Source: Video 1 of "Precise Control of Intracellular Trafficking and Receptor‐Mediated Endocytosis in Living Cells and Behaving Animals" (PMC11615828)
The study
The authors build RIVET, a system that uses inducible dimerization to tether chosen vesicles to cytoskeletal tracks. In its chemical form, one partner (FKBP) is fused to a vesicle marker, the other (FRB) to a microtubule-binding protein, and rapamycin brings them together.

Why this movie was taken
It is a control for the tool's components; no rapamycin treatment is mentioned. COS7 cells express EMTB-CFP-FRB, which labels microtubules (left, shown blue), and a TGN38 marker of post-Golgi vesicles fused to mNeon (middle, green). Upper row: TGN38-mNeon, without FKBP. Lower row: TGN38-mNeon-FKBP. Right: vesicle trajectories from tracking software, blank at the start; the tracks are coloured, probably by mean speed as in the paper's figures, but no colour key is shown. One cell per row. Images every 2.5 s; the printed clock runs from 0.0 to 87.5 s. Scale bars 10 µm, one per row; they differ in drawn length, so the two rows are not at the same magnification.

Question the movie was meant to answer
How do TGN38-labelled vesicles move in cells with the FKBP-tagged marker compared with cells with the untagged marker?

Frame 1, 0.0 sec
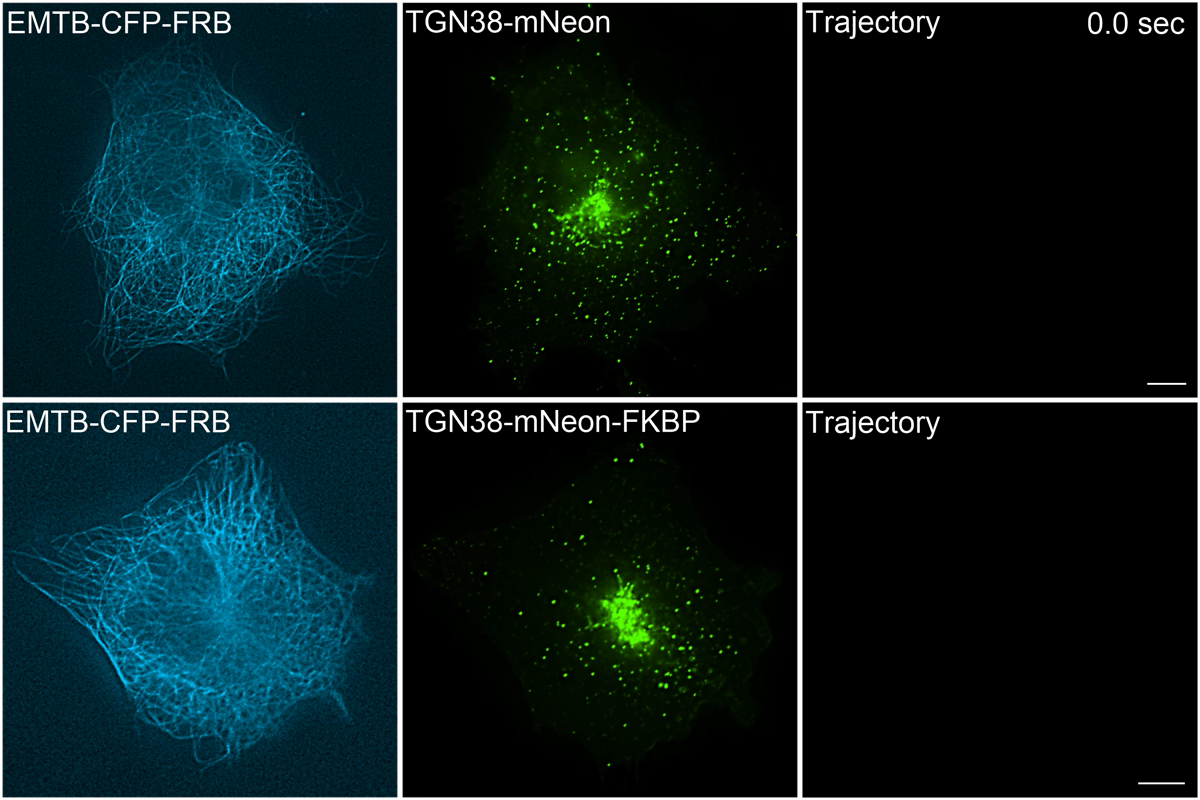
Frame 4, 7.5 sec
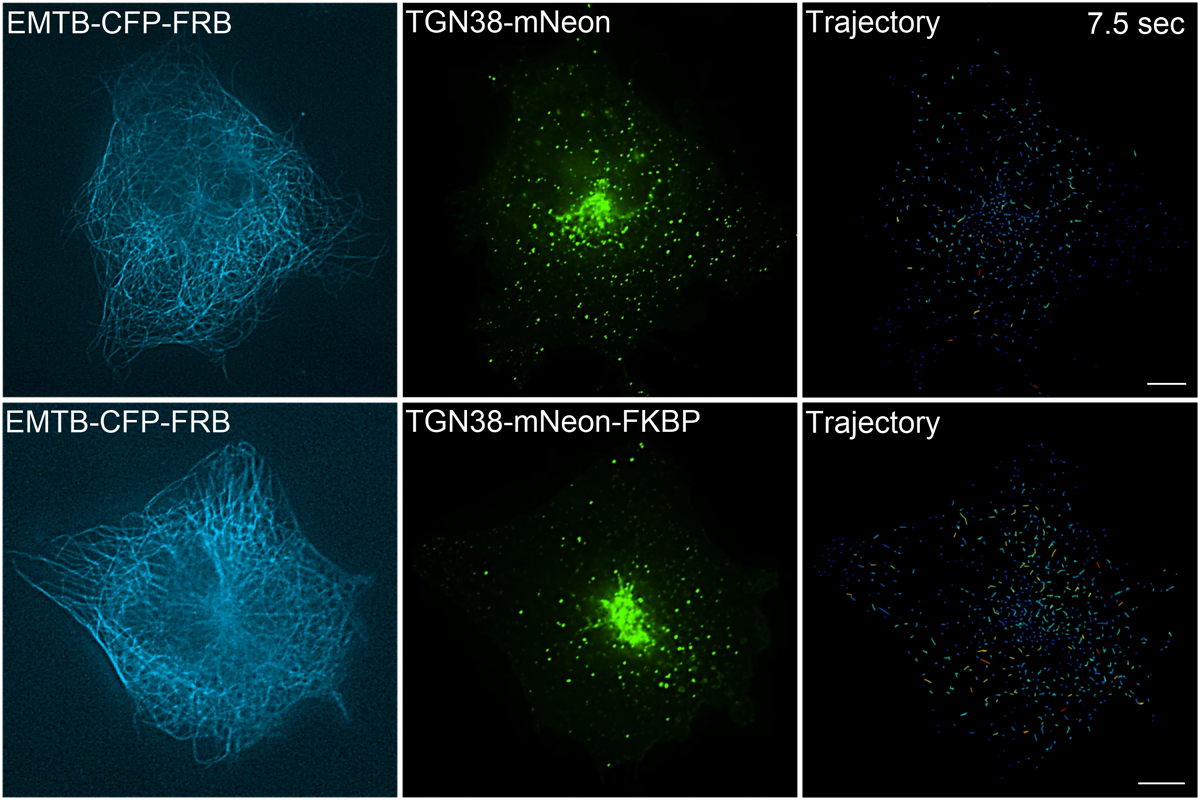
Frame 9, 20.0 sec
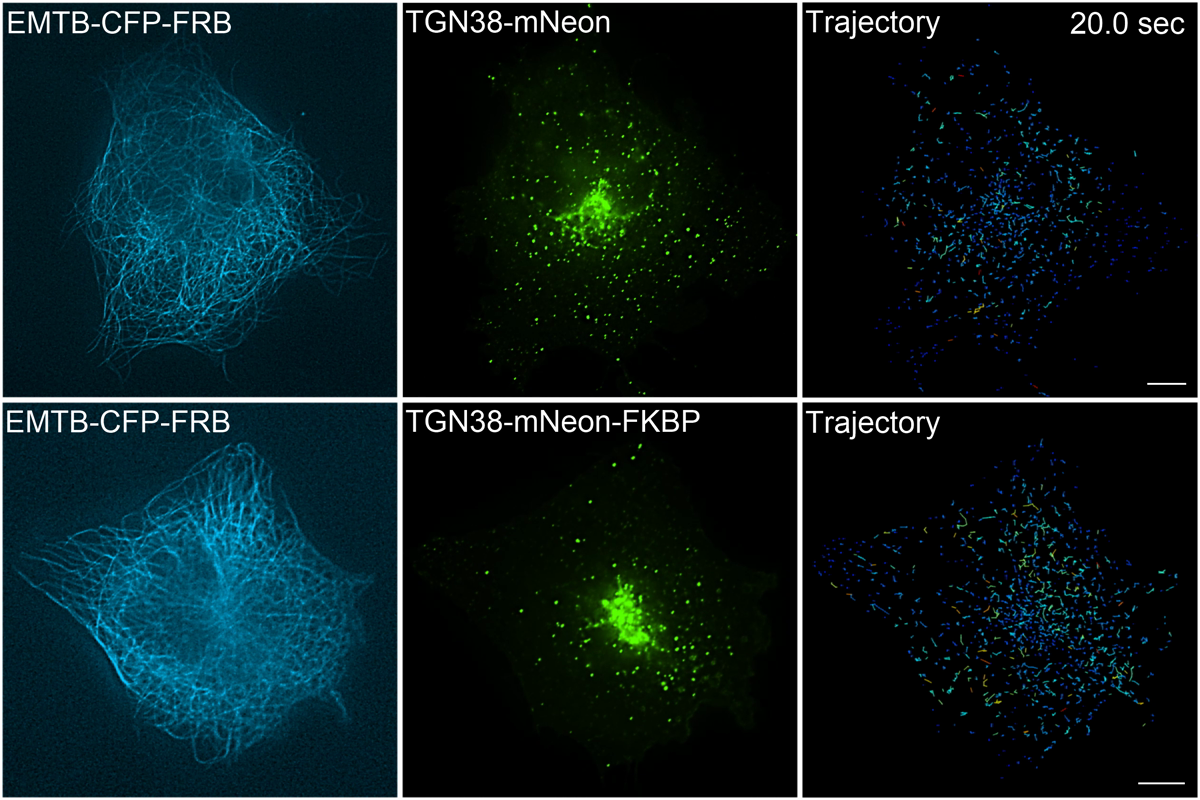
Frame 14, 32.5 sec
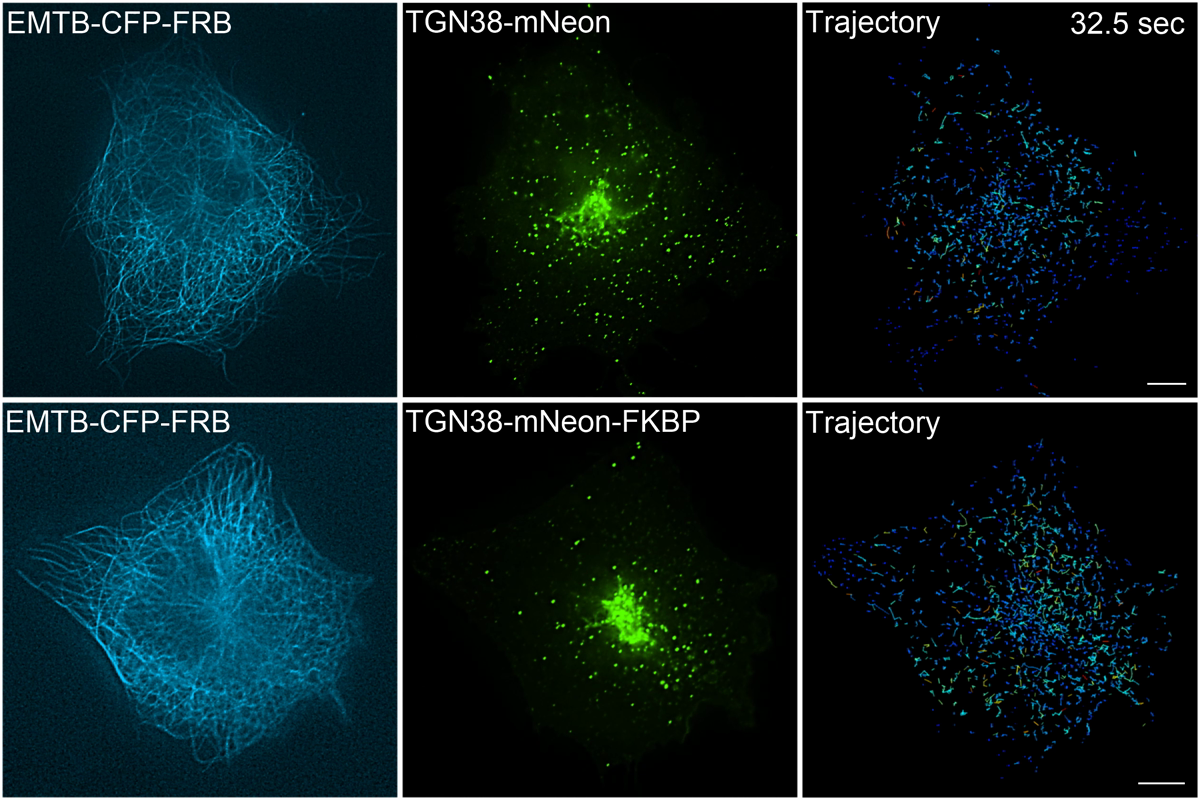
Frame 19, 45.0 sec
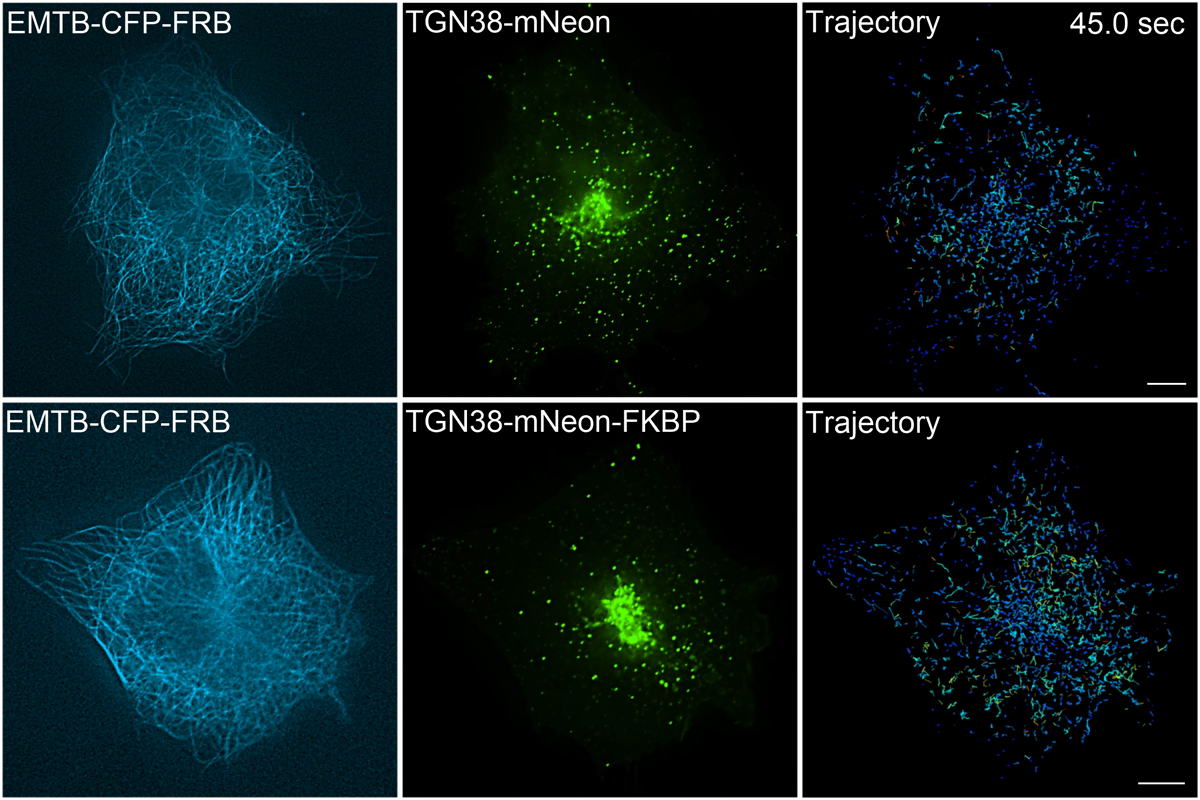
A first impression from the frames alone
Microtubule ends withdraw about 4 µm while TGN38 puncta stay at the tip. Seen: the foremost EMTB-marked ends, near the tip at the start, lie about 4 µm behind it by 82.5 s, while TGN38 puncta ahead of them stay and make only short tracks. Inference: whatever holds these vesicles does not need a microtubule, for example cortical actin, docking or an endosome-membrane contact. It also argues against FKBP-FRB linkage, because vesicles tethered to withdrawing microtubules might be pulled back with them. The puncta were already nearly still, so loss of the microtubules is not shown to have stopped them. Shortening, backward sliding and loss of EMTB from the ends are not distinguished.

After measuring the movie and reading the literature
Some marked vesicles stay while microtubule ends move
In one corner of one cell, microtubule ends grew and shrank by several micrometres while eight marked spots followed for almost the whole 87 s each shifted less than 0.7 µm, although only one of them was cleanly seen to lose its neighbouring microtubule for long.

What could not be tested comes first: no movie has a tubulin, actin, clathrin or membrane label, so what holds the puncta is unknown. The exact event could not be looked for in the four other movies opened.

The left tip of the FKBP cell holds small TGN38 puncta and a few microtubules that can be followed end by end. The first reader saw the ends fall back about 4 µm while the puncta stayed. The front does recede by about that much, but not as one withdrawal. Of four ends, two withdrew (about 7 and 3 µm) and two finished further out, having grown in and partly shrunk back. The foremost end at the finish is a newcomer. In the two microtubules tested, the lattice behind the ends does not move, and an injected 1 µm shift was recovered. Shortening is thus better supported than sliding; loss of EMTB alone is not excluded.

Eight of nine tip tracks present from frame 1 last to the end and shift less than 0.7 µm; with a stricter threshold five last over 75 s. Of these eight, one clearly loses its microtubule for 22 frames and stays within about 0.5 µm, one loses it only late, one gains one, three almost never have one, and two flicker. So the statement 'no microtubule needed' rests on about four puncta. Against it, the clean-loss punctum took larger steps after the loss (0.078 against 0.046 µm), and four of eight crept inward 0.44-0.66 µm, so a slow local flow is possible.

Static puncta far from microtubules are not peculiar to the FKBP cell. In the untagged cell 29 tracks more than 2 µm away move at 0.031 against 0.079 µm/s near one; in the FKBP cell the trend is weaker and uneven (0.053 against 0.078). Position near the edge is a confounder. In the nocodazole movie, one cell per condition, speed is 0.043 against 0.077 µm/s and confinement 64% against 27%. The authors plot this in Fig. S10, with 48% slowing, but also about 60% of motion classed as free, and they implicate actin. Fig. S1g shows these cells; the passages read do not discuss the tip.

Rab6 vesicles immobilising at cortical sites and peripheral microtubules that grow out and shrink back are known. The argument against FKBP-FRB linkage is weak, since shortening would release a tether; the untagged cell is the better evidence. What is left is a drug-free illustration, in one corner of one cell, of a point the paper makes with nocodazole.

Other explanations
1. Backward sliding or network retraction (about 5% as main cause): still texture in 2 microtubules and no large edge movement speak against it. For it: inward creep of 4 of 8 puncta and an inward shift of the lower tip edge of about 0.26 µm, so a small local flow is possible.
2. EMTB lost from lasting microtubules (about 5%): sharp fronts, regrowth and a 1% change in bright signal speak against it; not excluded without tubulin.
3. Focus shift or drift (about 2%): drift at most 0.1 px, puncta sharp, other microtubules enter the tip meanwhile.
4. Puncta held by unseen microtubules (about 15%): confinement under nocodazole in S10 speaks against the need for them, but in another cell.
5. Selection: 8-frame minimum and the link limit miss puncta that leave fast, so 'stay' applies to tracked puncta only.
6. FKBP-FRB linkage: not needed, since no rapamycin is mentioned and the untagged cell has static puncta far from microtubules. The first reader's argument is weak: a shortening microtubule would release a tether rather than must drag it.

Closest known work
Nearest: PMC11615828 (source, opened, passages and Figs S1, S10): same marker and cell type; drug loss of microtubules confines vesicles. Left as new: one punctum followed through a natural, drug-free loss of its neighbouring microtubule.
PMC5399970 (review, opened, passages): Rab6A vesicles immobilise and fuse at cortical LL5β/ELKS sites; differs in marker, and docking is not tested here.
PMC4583408 (opened, passages): fly S2 peripheral microtubules grow to the edge, pause and shrink back; growth 10.04 µm/min (0.17 µm/s) at the periphery, as fitted here. No vesicles.
PMC7710357 (opened, passages): Rab6 vesicles reach microtubule plus ends in HeLa and fuse near the periphery; different marker.
PMC6605799 (opened, my search words not found; only the abstract seen): secretion hotspots near focal adhesions.
PMC3846831 (not opened; abstract only): a Golgi protein cycling to the surface in Rab6 vesicles.

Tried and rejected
Drift, repeated frames, bleaching and sliding were tested. The first step-versus-distance test counted the printed label as puncta (far bin amplitude 110.8) and was redone without label rows; a check's whole-cell group has the same fault and is not used. S10 speeds in a check used a wrong scale bar and were redone. The rate for the second bright lower microtubule jumped and is not used. Withdrawn from my first draft: that most puncta stayed after their microtubule left (only 1 of 8 is clean); that only two or three puncta crept (4 of 8 did); and that the tip anchor is stronger than nocodazole confinement (0.024 against 0.043 µm/s compares different cells, puncta and filter settings). In the FKBP cell the confinement trend is uneven: 29%, 31%, 49%, 46% with distance.

